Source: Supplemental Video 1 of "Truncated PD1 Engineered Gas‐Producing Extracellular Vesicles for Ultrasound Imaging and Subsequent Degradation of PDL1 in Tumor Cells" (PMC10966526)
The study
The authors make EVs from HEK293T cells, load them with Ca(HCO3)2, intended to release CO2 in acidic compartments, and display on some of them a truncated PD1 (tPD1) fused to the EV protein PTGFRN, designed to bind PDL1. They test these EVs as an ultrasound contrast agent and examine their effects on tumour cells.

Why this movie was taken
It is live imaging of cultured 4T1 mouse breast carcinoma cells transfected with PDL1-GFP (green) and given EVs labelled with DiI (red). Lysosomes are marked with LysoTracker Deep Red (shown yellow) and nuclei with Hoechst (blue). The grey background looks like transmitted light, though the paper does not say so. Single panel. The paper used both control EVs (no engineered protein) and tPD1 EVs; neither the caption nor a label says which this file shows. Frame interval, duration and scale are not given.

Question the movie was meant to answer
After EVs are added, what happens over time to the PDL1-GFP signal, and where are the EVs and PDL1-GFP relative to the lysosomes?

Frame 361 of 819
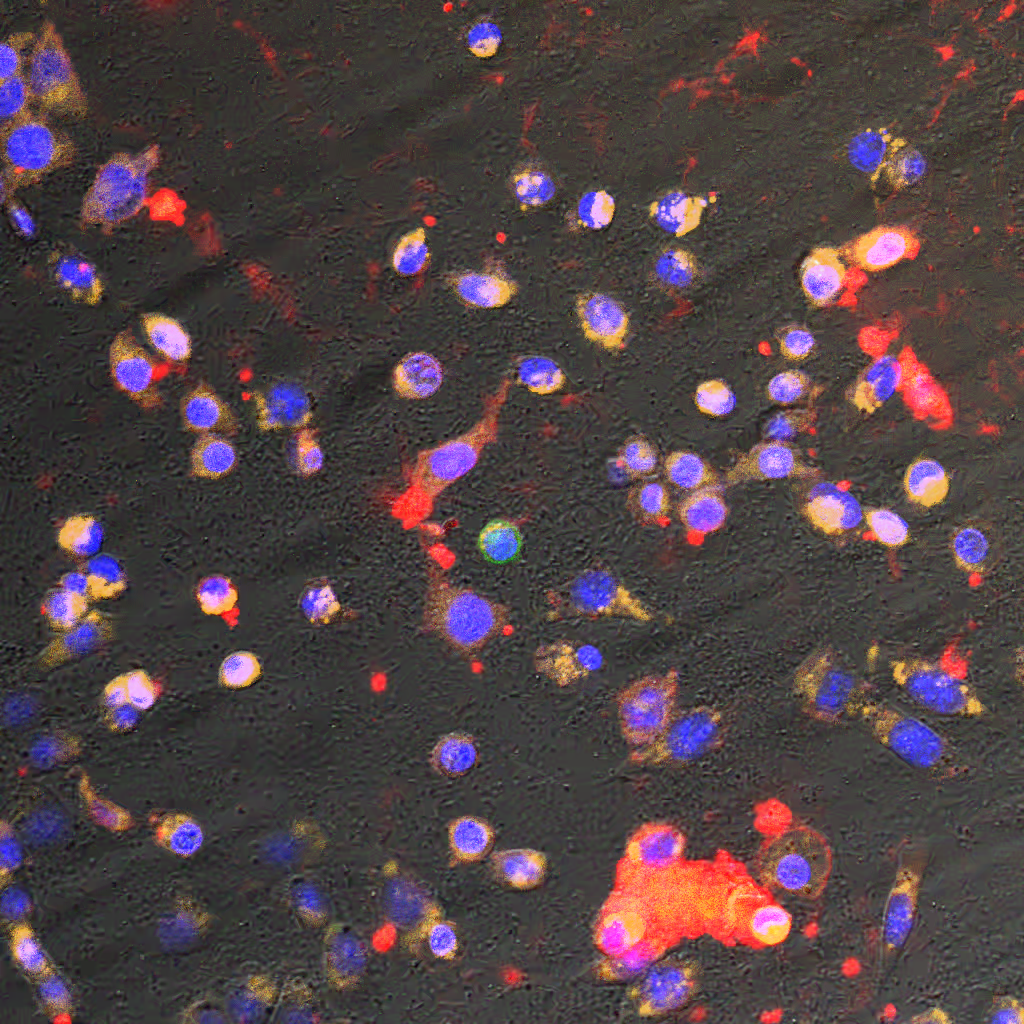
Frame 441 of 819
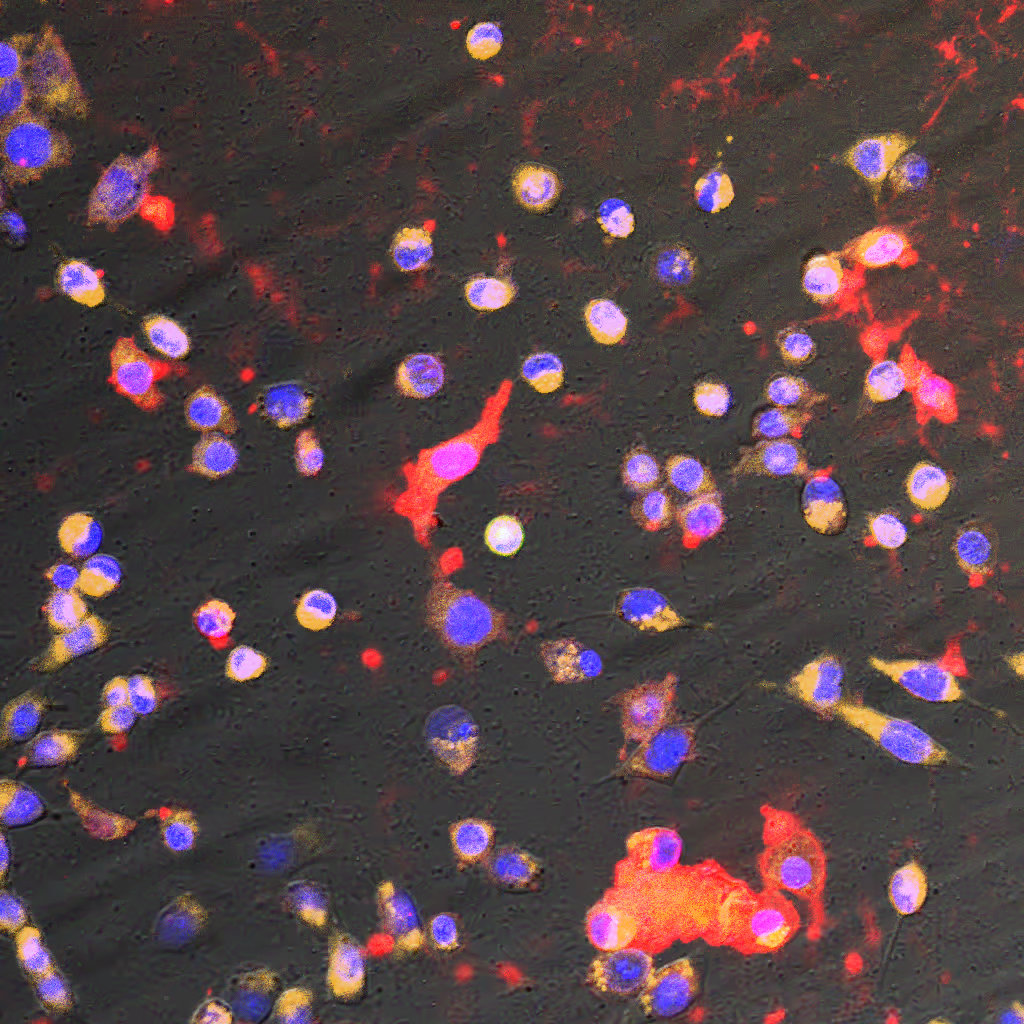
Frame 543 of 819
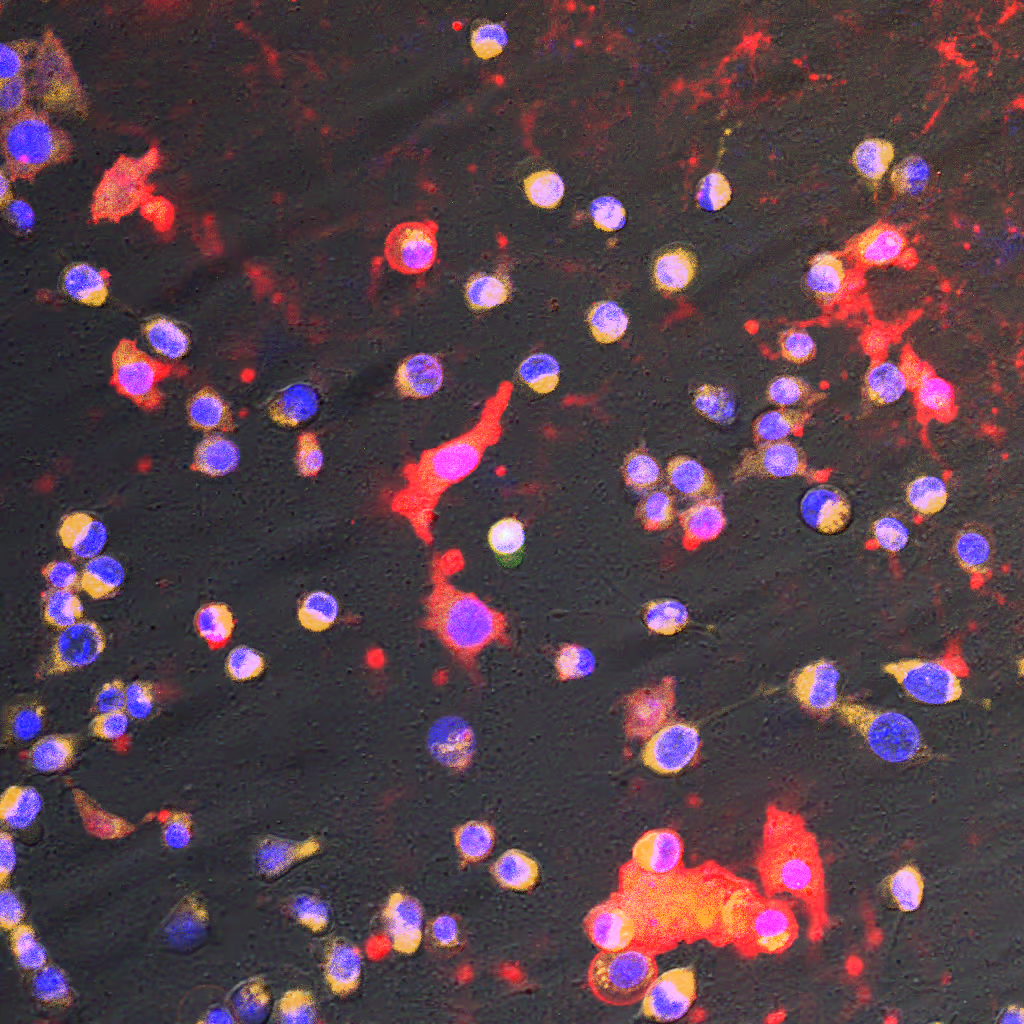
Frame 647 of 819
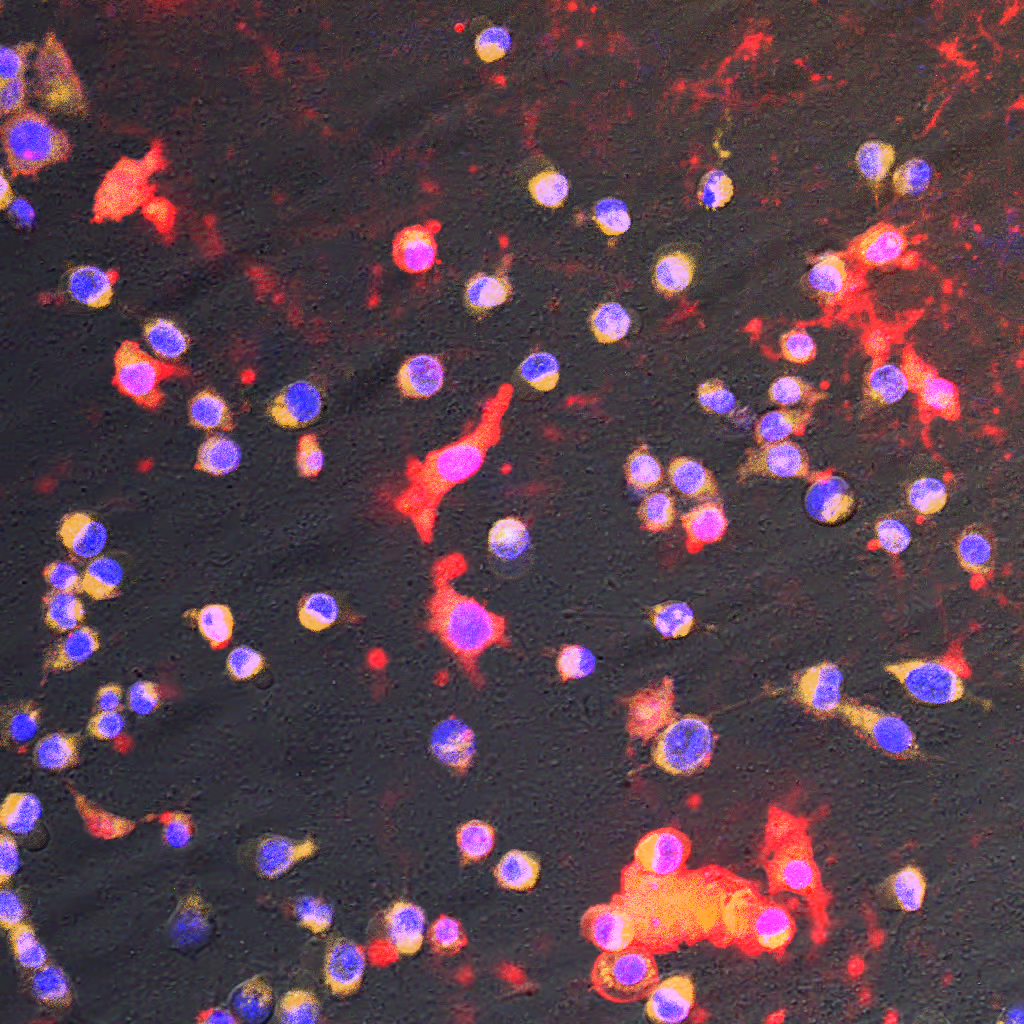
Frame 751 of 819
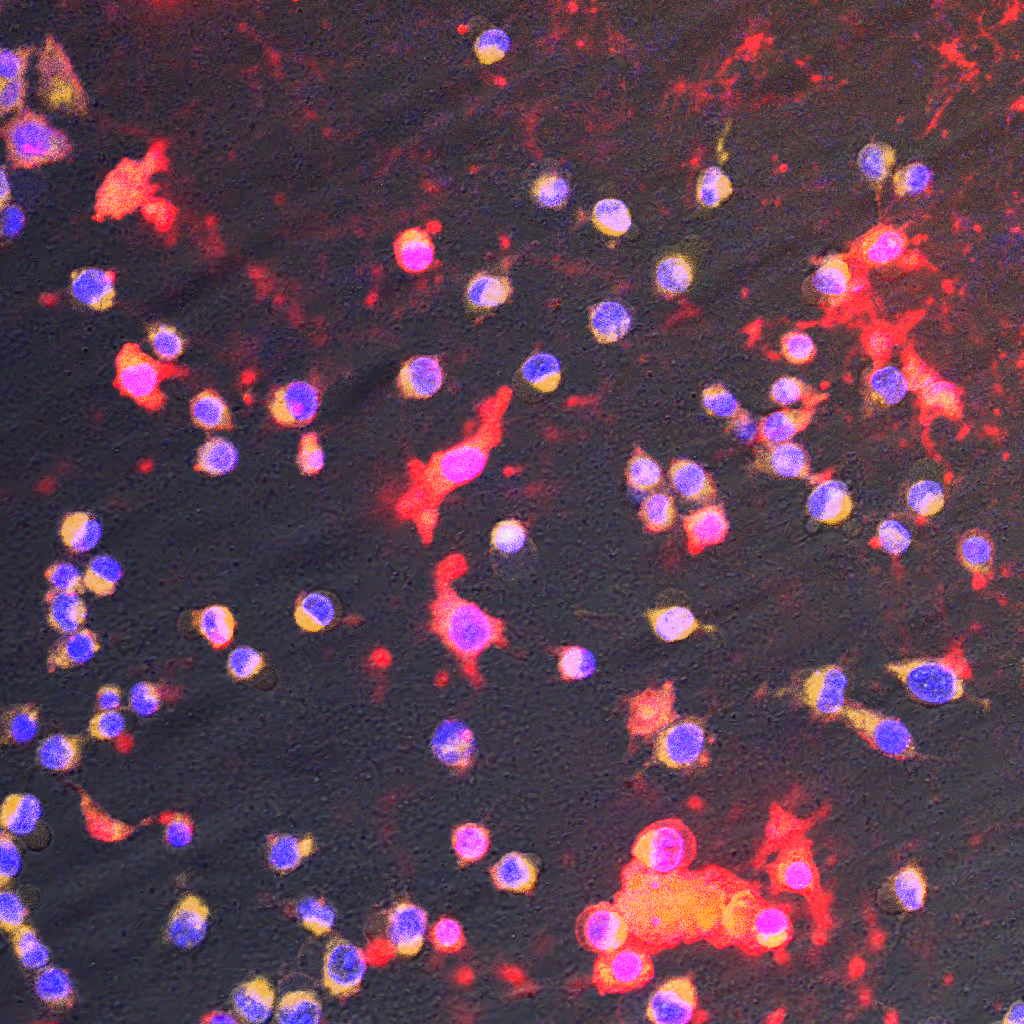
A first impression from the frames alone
GFP fills the bleb volume and is lost abruptly, suggesting a soluble GFP pool. Seen: the bleb is filled with GFP at 490-607 rather than only rimmed. By 630 GFP is gone from bleb and body while the transparent bleb outline persists to the end. Known: an intact membrane fusion should stay with the remaining membrane. Inference: part of the signal was cleaved, free or overexpressed soluble GFP, so a fall in PDL1-GFP can report permeabilisation instead of PDL1 degradation.

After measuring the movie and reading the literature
Green filling a dying cell's bleb vanishes suddenly
In the only green-tagged PDL1 cell of the control movie, a bleb filled with green lost its inner green between two consecutive images while a faint green rim lasted one image longer, which fits loose GFP leaking from a dying cell better than PDL1 being degraded, but no leak test was done.

First, what is missing: no death dye, anti-GFP blot, surface PDL1 stain or raw channel is available, so leakage and free GFP are inferred. The evidence is one bleb on one cell, the only PDL1-GFP cell in Video 1.

PDL1 is a membrane protein and an intact GFP fusion should outline a bleb, not fill it. From about frame 471 this cell extrudes a bleb that is green throughout. Between consecutive time points, 605 and 615, lumen green falls from about 22 to zero; the result holds for nine choices of centre, and only 1 of 5,152 other boxes in the frame drops as much. A green rim is still present at 615, in 5 of 6 sectors, and is gone at 625, while the transparent outline stays to the end. The simplest account is mobile GFP-containing material leaving through a leaky membrane, with weaker membrane signal behind it.

Several measurements limit this. The rim value shifts with the chosen centre, so I do not claim that it was unchanged. The rim itself disappears one time point later. Body GFP cannot be followed, since LysoTracker and Hoechst colour saturate there; the first reader's 'gone from the body' is untested. In Video 2, one of three GFP cells shows a lasting one-step drop, about 58%; one drops, recovers and drops again; one fades gradually. So the pattern does not cover all GFP loss. Green over the nucleus before death fits free GFP, but blur could produce it. Table S1 shows a direct fusion that keeps GFP's start codon, leaving cleavage or internal initiation open.

Fig. 6G places this field in the control-EV arm and its panels stop before the bleb. The event is therefore neither reported nor plotted, and it does not test tPD1. The paper's blot and flow cytometry are unaffected.

Rod-shaped bodies, most likely bacteria, multiply in Video 1 from about frame 150-200 to dense at 315-355 and were not seen in the Video 2 crops. Background texture later falls, perhaps by settling or focus. Contamination is a plausible but untested cause of this cell's death.

Sudden GFP loss from single dying cells is known (PMC5682879), as is retained membrane architecture after soluble release (PMC10611922) and soluble GFP from a membrane fusion (PMC9304784). What is left as new is narrow: one PDL1-GFP control cell in which GFP loss looks like leakage.

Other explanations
1. Lysosomal degradation of PDL1-GFP (the paper's reading): control-EV cell, little LysoTracker colour in the bleb, loss in one step. Sampling interval unknown. About 5%.
2. Membrane-only GFP blurred by thick focus: a shell should be rim-bright (1.66); measured rim was at most about lumen level, and the lumen emptied with rim still visible. But the rim estimate depends on centring. About 8%.
3. Fusion protein on ER or vesicles inside the bleb, dispersed or moved away: smooth filling argues against it, resolution is limited. About 10%.
4. Focus, bleaching, dilution or display: 1 of 5,152 other boxes changed as much and bleb size barely changed, so no field-wide shift; a local focus change is not fully excluded. About 4%.
5. Acid quenching of GFP, perhaps in bacterially acidified medium: not excluded, and may explain the later rim loss. About 5%, may overlap with leakage.
6. LysoTracker bleed-through: lumen had G about 40, R about 11 at 555, against.

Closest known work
NEAREST: PMC5682879 (passages opened). Single dying macrophages lose cytosolic GFP precipitously 4-5 min after Sytox entry. Same: sudden GFP loss in dying cells. Differs: free GFP by design, pyroptosis, death dye.
PMC10611922 (passages opened): pyroptotic corpses release soluble proteins, keep organelles and membrane architecture.
PMC9304784 (passages opened): beta1-GFP, a membrane protein fusion in breast cancer cells, is cleaved to a soluble GFP-tagged tail that reaches the nucleus; no lysis.
PMC12401683 (passages opened): NINJ1-dependent lysis and content release of apoptotic bodies.
PMC10657445 (passages opened): NINJ1 and permeabilisation after swelling.
PMC9951344 (abstract only): PD-L1 trafficking.
LEFT AS NEW: only that a PDL1-GFP degradation readout shows one such event, in its own control. Searches were limited.

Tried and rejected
Whole-cell GFP trace as a degradation measure: rejected, overlays saturate the body. Dilution by bleb growth: rejected, edge moved about 2-3 px. 'Rim unchanged across the step': withdrawn after varying the centre. Video 2 as a clean repeat: withdrawn, 1 lasting drop, 1 ambiguous, 1 gradual. Field-wide shift: tested, 1 of 5,152 boxes as large. Death of other Video 1 cells: judged by eye, not counted. Hours per frame: not established.

